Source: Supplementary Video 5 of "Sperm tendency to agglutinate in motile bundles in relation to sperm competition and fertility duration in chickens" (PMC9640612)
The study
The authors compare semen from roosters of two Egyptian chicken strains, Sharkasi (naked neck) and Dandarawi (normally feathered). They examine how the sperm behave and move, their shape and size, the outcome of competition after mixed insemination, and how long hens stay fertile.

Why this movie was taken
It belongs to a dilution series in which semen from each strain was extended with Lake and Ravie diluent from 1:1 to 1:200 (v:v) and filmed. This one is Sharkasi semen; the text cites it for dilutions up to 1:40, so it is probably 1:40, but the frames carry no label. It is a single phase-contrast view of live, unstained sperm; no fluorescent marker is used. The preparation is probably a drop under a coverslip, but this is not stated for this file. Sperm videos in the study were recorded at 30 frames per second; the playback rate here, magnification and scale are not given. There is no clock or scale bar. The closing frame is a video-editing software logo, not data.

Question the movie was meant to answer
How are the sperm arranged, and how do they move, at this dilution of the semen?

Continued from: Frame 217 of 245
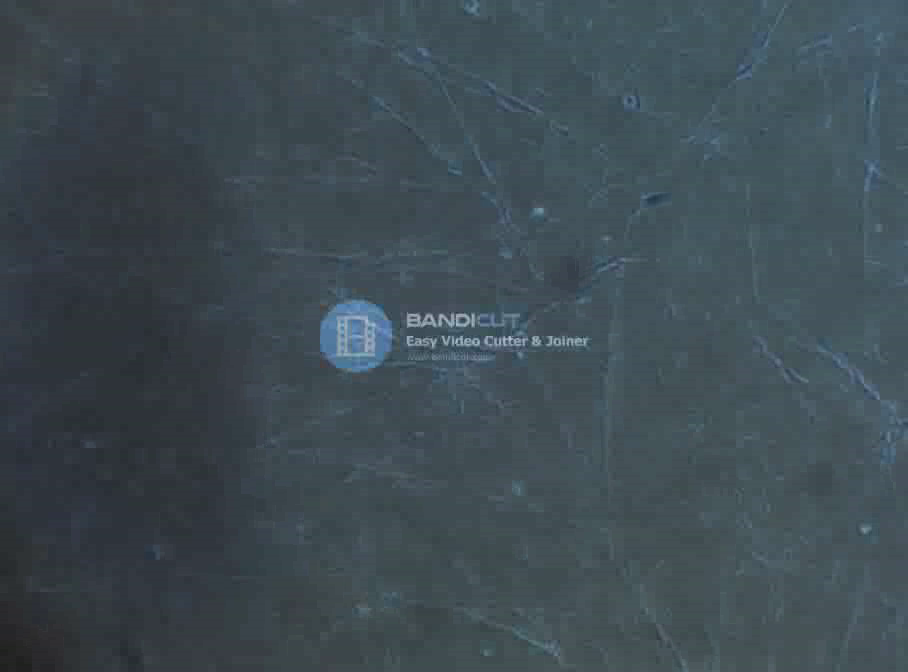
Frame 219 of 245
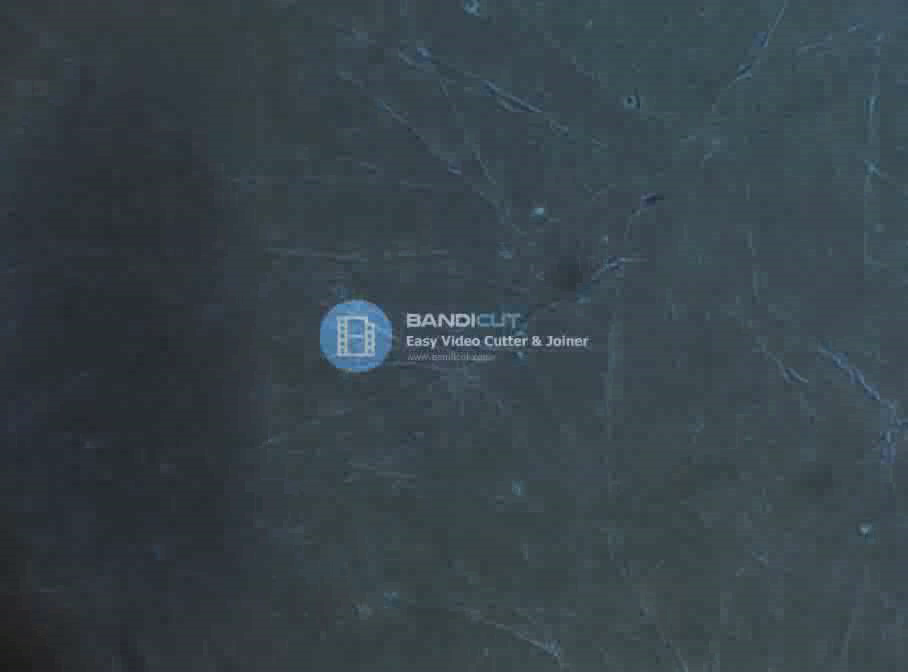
The Sharkasi sperm show no readable change in arrangement: the arm beside the large dark spot, the short curved strand above it and the forked strand at the far side keep their positions and contacts. The steep strand below the arm, and the descending branch of the paired diagonal strands, now look broken into pieces. Yet their remaining parts stay on the same lines, and no sperm gather beside the gaps, so the cells have not left. When strands really broke up earlier, they bent, tips retreated or curved sperm bunched nearby. The thinnest strands are lost first as the closing fade deepens, while thicker ones, with more overlapping cells, probably stay visible longer.

This held, dimming view cannot show whether flagella were beating, and it leaves the balance between adhesion and alignment unchanged.

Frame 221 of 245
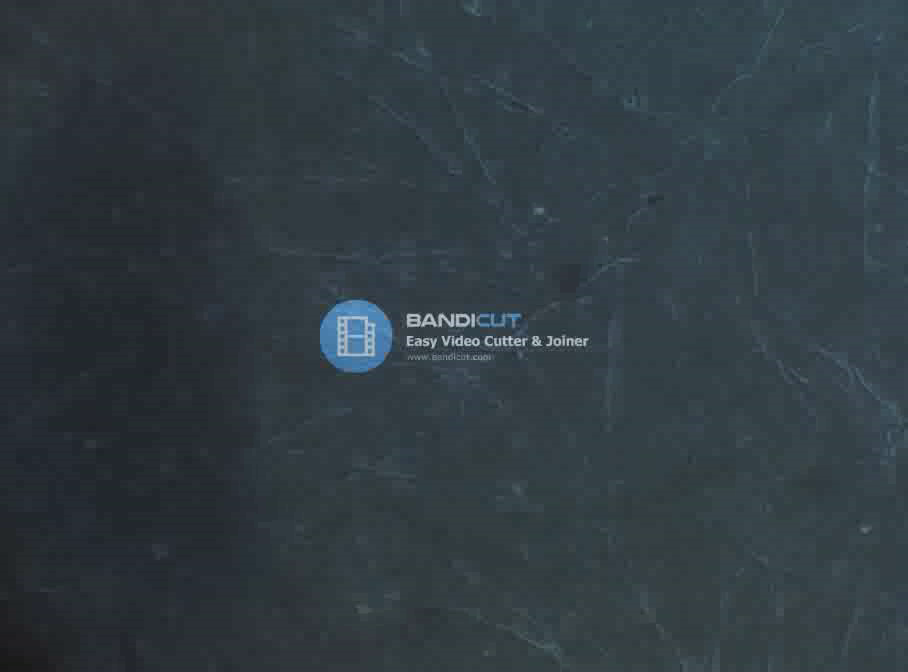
The Sharkasi sperm show no new rearrangement: the arm beside the large dark spot, the short curved strand above it and the forked strand at the far side keep their positions and contacts, and the round bodies stay put. The descending branch of the paired diagonal strands, which looked broken in the last note, now reads as a more continuous line along the same path, even though the view as a whole is dimmer. Sperm could hardly have left and refilled that strand in two frames without its ends moving, so those gaps were compression losses, which supports the earlier reading that the cells had not left.

The steep strand below the arm still fades at its lower end without retreating or bending. As a held, fading view, this interval says nothing about flagellar beating, adhesion or alignment.

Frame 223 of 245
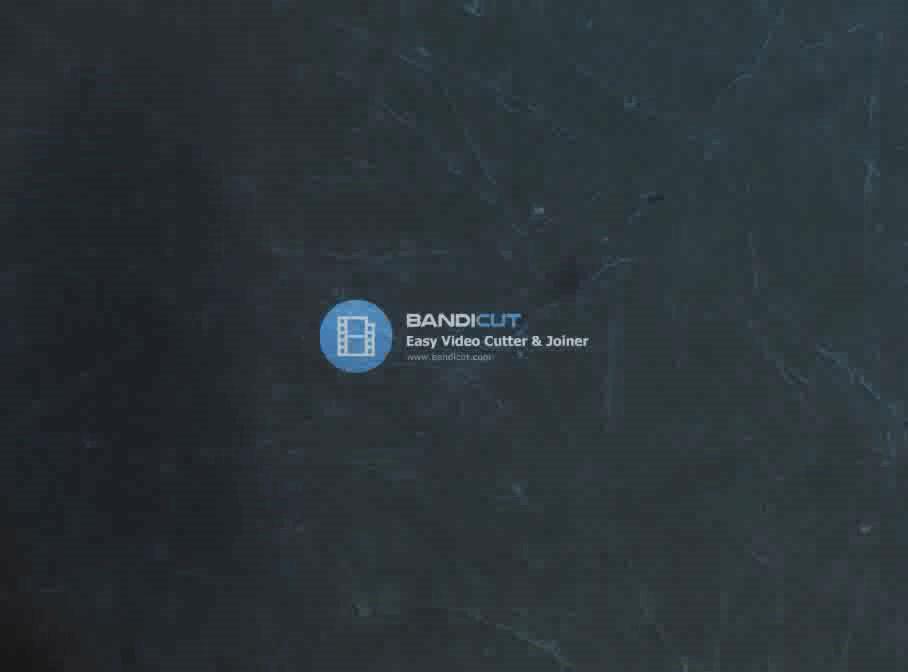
The Sharkasi sperm show no new rearrangement: the outer end of the arm beside the large dark spot, the short curved strand above it and the forked strand at the far side keep their positions, and the round bodies stay put. The upper sideways strand near the shaded side drops from view, and the inner part of the arm toward the hub thins, yet no sperm gather beside them and no strand end slides or bends. The descending branch of the paired diagonal strands, which had looked continuous, is patchy again along the same path. Strands gained and lost this way reflect contrast near the limit of detection in a deepening fade, not sperm joining or leaving.

This held view cannot show whether flagella were beating, so the reading of motile, partly adhesive bundles is unchanged.

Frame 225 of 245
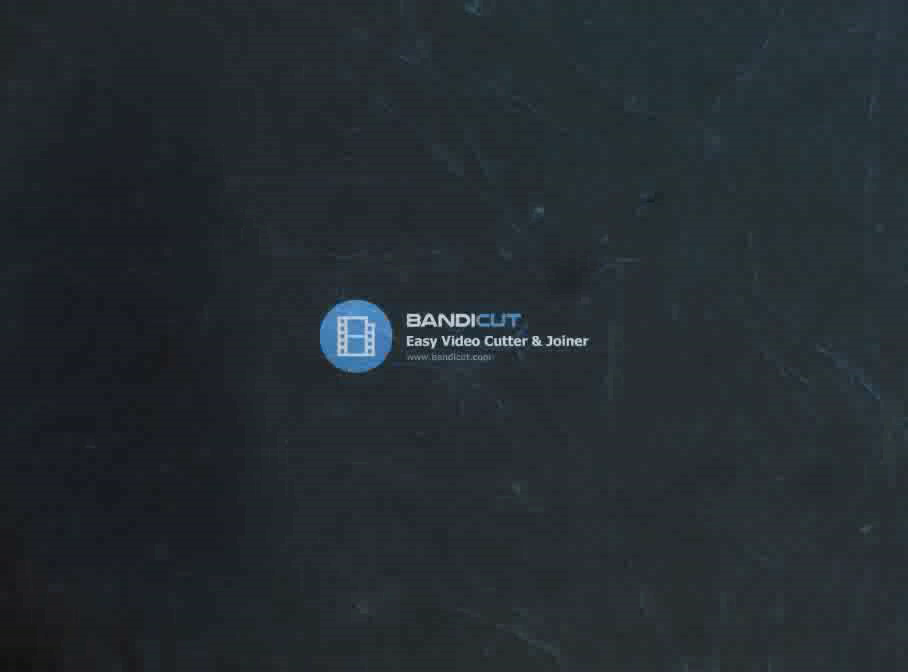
The Sharkasi sperm show no readable rearrangement: the steep strand below the arm, the forked strand at the far side and the round bodies all keep their places as the closing fade deepens. The arm's outer end beside the large dark spot now looks flatter and shorter, which could pass for a strand bending. But its tip stays put while the part nearer the spot drops out, so this is lost contrast rather than sperm turning. The upper far-side strand and the cells along the lower margin also dim where they lie, with no sperm gathering beside them.

The held, fading view says nothing about flagellar beating or adhesion. The reading of motile, partly adhesive bundles rests only on what was seen before the fade.

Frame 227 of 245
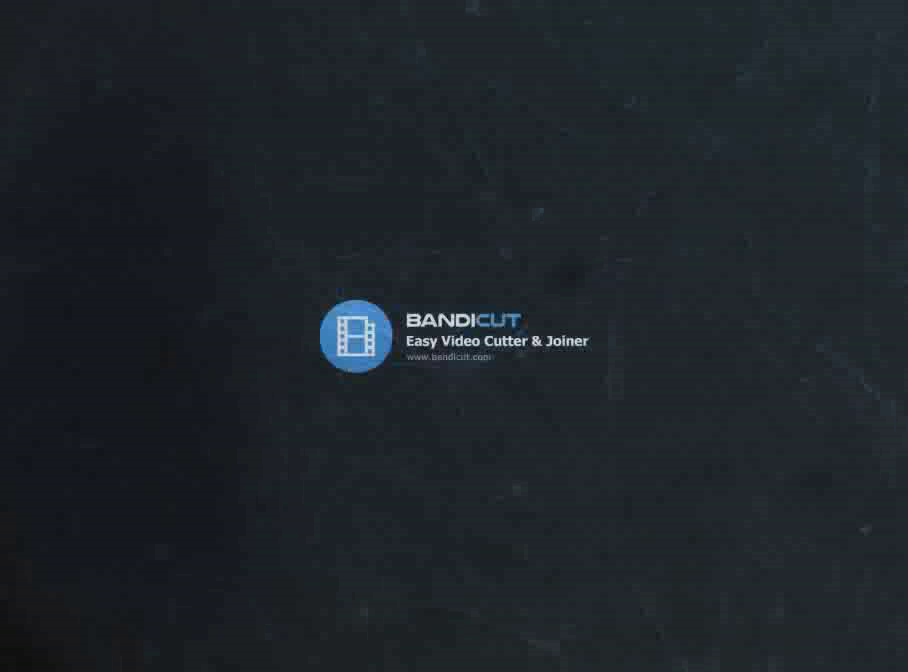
The Sharkasi sperm show no readable rearrangement: the outer tip of the arm beside the large dark spot, the thicker branch of the paired diagonal strands and the round bodies keep their places as the closing fade deepens. The thinner, descending branch of that pair and the cells along the lower margin nearly vanish, and the steep strand below the arm is reduced to a faint remnant on its old line. No strand end slides and no sperm gather nearby, so these cells have dropped below detectable contrast rather than left.

The order of loss probably reflects how many sperm overlap in each strand, not which cells swim or stick. With flagellar beating unreadable, the interval adds nothing on adhesion or alignment.

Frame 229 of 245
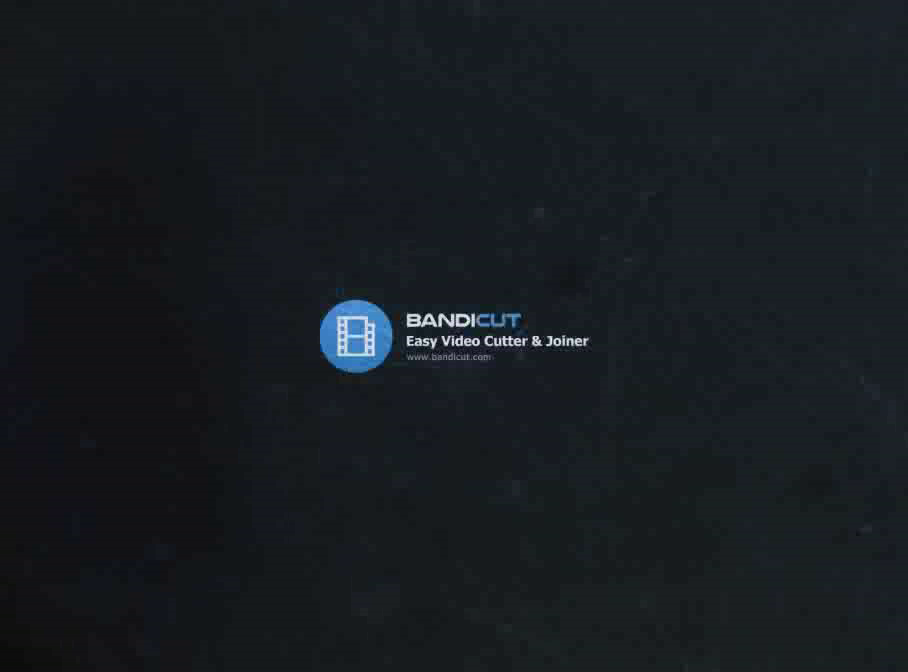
The Sharkasi sperm can barely be followed now, and nothing that remains shows them rearranging. The steep strand below the arm all but drops out over these two frames, the descending branch of the paired diagonal strands is gone, and the thicker branch survives only as a short piece on its old line. The few round bodies still detectable, including the one beside the large dark spot, stay where they were, so the cells have sunk below visible contrast in the closing fade rather than dispersed.

With the strands all but erased, their thickness can no longer be compared either. The held view says nothing about flagellar beating, and the reading of motile, partly adhesive bundles rests on what was seen before the fade.

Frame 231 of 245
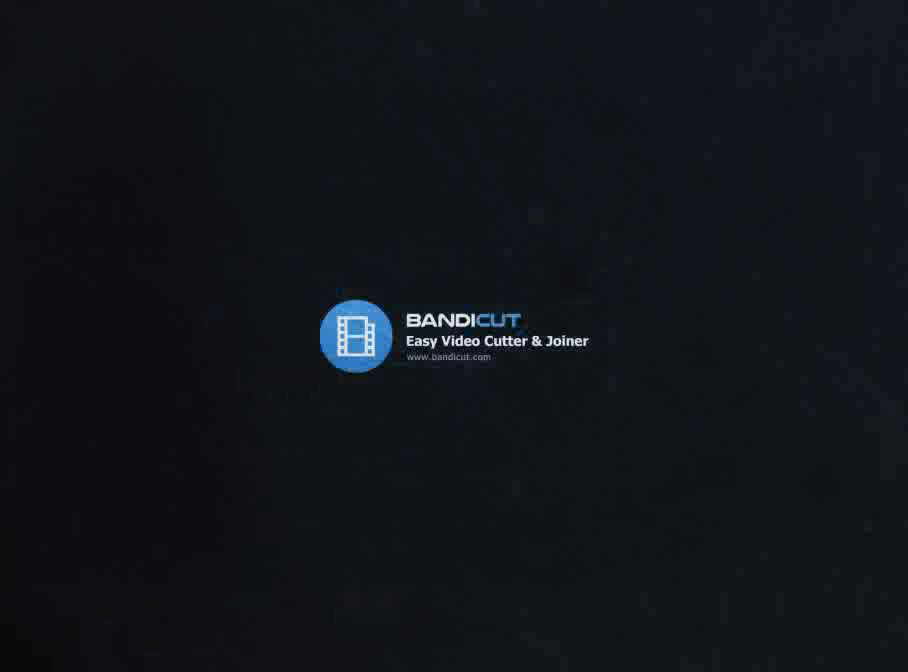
The Sharkasi sperm can no longer be followed by eye: over these two frames the last short piece of the thicker diagonal strand sinks into the background, along with the junctions and curved single cells. What contrast remains, about a sixth of the original, still matches the held arrangement in place, and the round body beside the large dark spot fades without shifting. The closing fade has therefore hidden the cells where they lay, and their disappearance is not dispersal, sinking or death.

From here the movie carries no information about flagellar beating, alignment or adhesion. Its answer to the dilution question stays with the earlier footage, in which sperm at probably 1:40 formed, linked and frayed strands within about a second at real-time playback while some knots where strands met persisted for seconds. That combination fits motile bundles held partly by adhesion, with alignment by collisions and flow still possible.

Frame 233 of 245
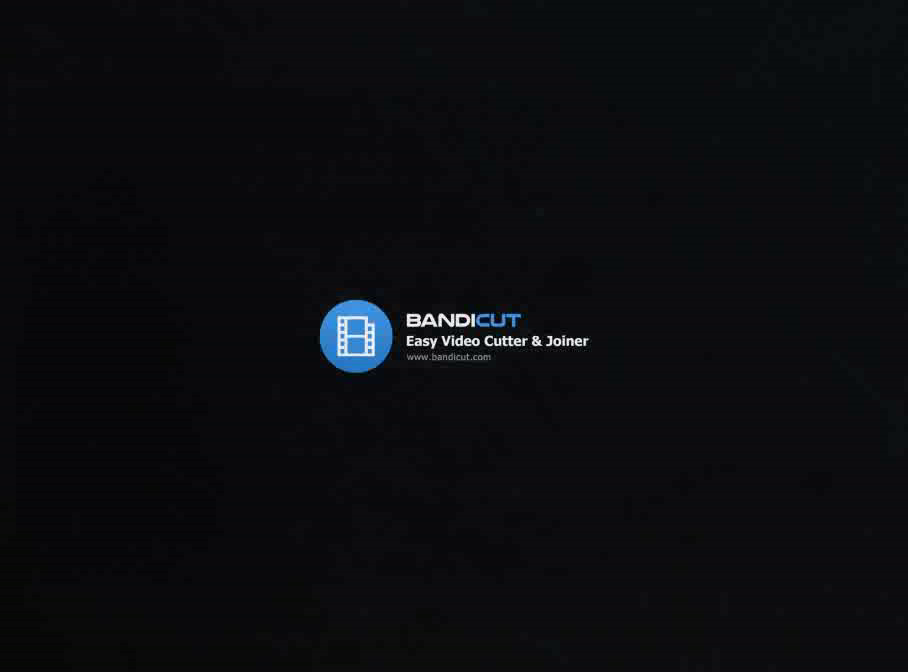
The Sharkasi sperm remain hidden, so nothing in these two frames reports on their swimming or arrangement. The round body near the large dark spot is still a barely detectable speck in the same place, and a very faint diagonal streak toward the far side lies where the forked strand was. It is probably the last remnant of that strand, not a strand returning, because the closing fade covers a held image now at about a tenth of its contrast.

The evidence on dilution still ends before the fade: motile, partly adhesive bundles are the likeliest reading, with alignment by collisions and flow probably contributing.

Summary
Rooster sperm are long, flagellated swimmers, and at this density many Sharkasi sperm gather into strands longer than any one cell, forming a branching network with curved single sperm between. Taking playback as 30 frames per second, cell outlines change within about 0.1 s, as beating flagella would cause, while the strand pattern loses half its likeness to itself in about 0.6 s as strands bend, extend, link and fray. By about 2 s (frame 59) the central V has become an X. By 2.9 s (frame 88) a tangle at the lower right has drawn out into two crossing strands with a knot at their crossing, and that knot remains until the live footage ends. By 4.8 s (frame 146) the X is a many-armed hub, while a nearby steep strand has retreated. Links keep changing until frame 195 (6.5 s). These strands are probably the motile, thread-like bundles known in this strain, held by wrapped tails and an adhesive coat (PMC9338266); thrust, collisions and shared flow probably add alignment. After that the image is held and fades under the logo, so the sperm's apparent disappearance is not biological.

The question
The movie answers partly. At this dilution, probably 1:40, Sharkasi sperm are not evenly dispersed: many lie in strands that cross and join, while others remain single or tangled (frames 1 and 146). The arrangement is dynamic. Strands form, reroute and dissolve between frames 1 and 195, and round bodies drift in different directions or stay still, which argues against bulk flow as the main cause. Movement of strands is therefore clear, but no steady stream of cells can be seen running along them: their internal detail mostly wobbles or creeps slowly. Heads and beats are unresolved within strands, so cell speed, direction and motile fraction cannot be read. Nor can this clip alone separate sticking from alignment or show how dilution changes behaviour. The frames after the hold add nothing.

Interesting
First, meeting points outlast their arms. The lower-right knot stays in nearly the same place from about frame 88 to 195, and the central hub holds while its arms change. This favours some attachment at junctions, although crowding or overlap in depth could mimic it. Confidence is moderate. Comparing washed sperm at matched density, with and without seminal plasma, and with motility reversibly inhibited, would separate sticking from crowding and thrust.

Second, a strand can slide as a unit and reverse. The steep strand below the hub's arm crept upward between frames 146 and 175 and then downward. Mixed headings within the bundle, or tension from its attachments, could explain this. Confidence is low to moderate. Sparse fluorescent labelling and tracking of heads at high magnification would test it.

Third, strands seem to anchor on objects. Several end at a round body that never moves, and another round body is carried at a strand's tip toward the hub's arm. In earlier work on this strain, bundles also stuck to walls and debris (PMC9338266). Such holding could help sperm stay in the hen's storage tubules, but that is a guess from this clip. Confidence is moderate for contact and low for adhesion, because contact by chance or at another depth would look similar. Focal stacks and gentle flow would show whether the strands hold.

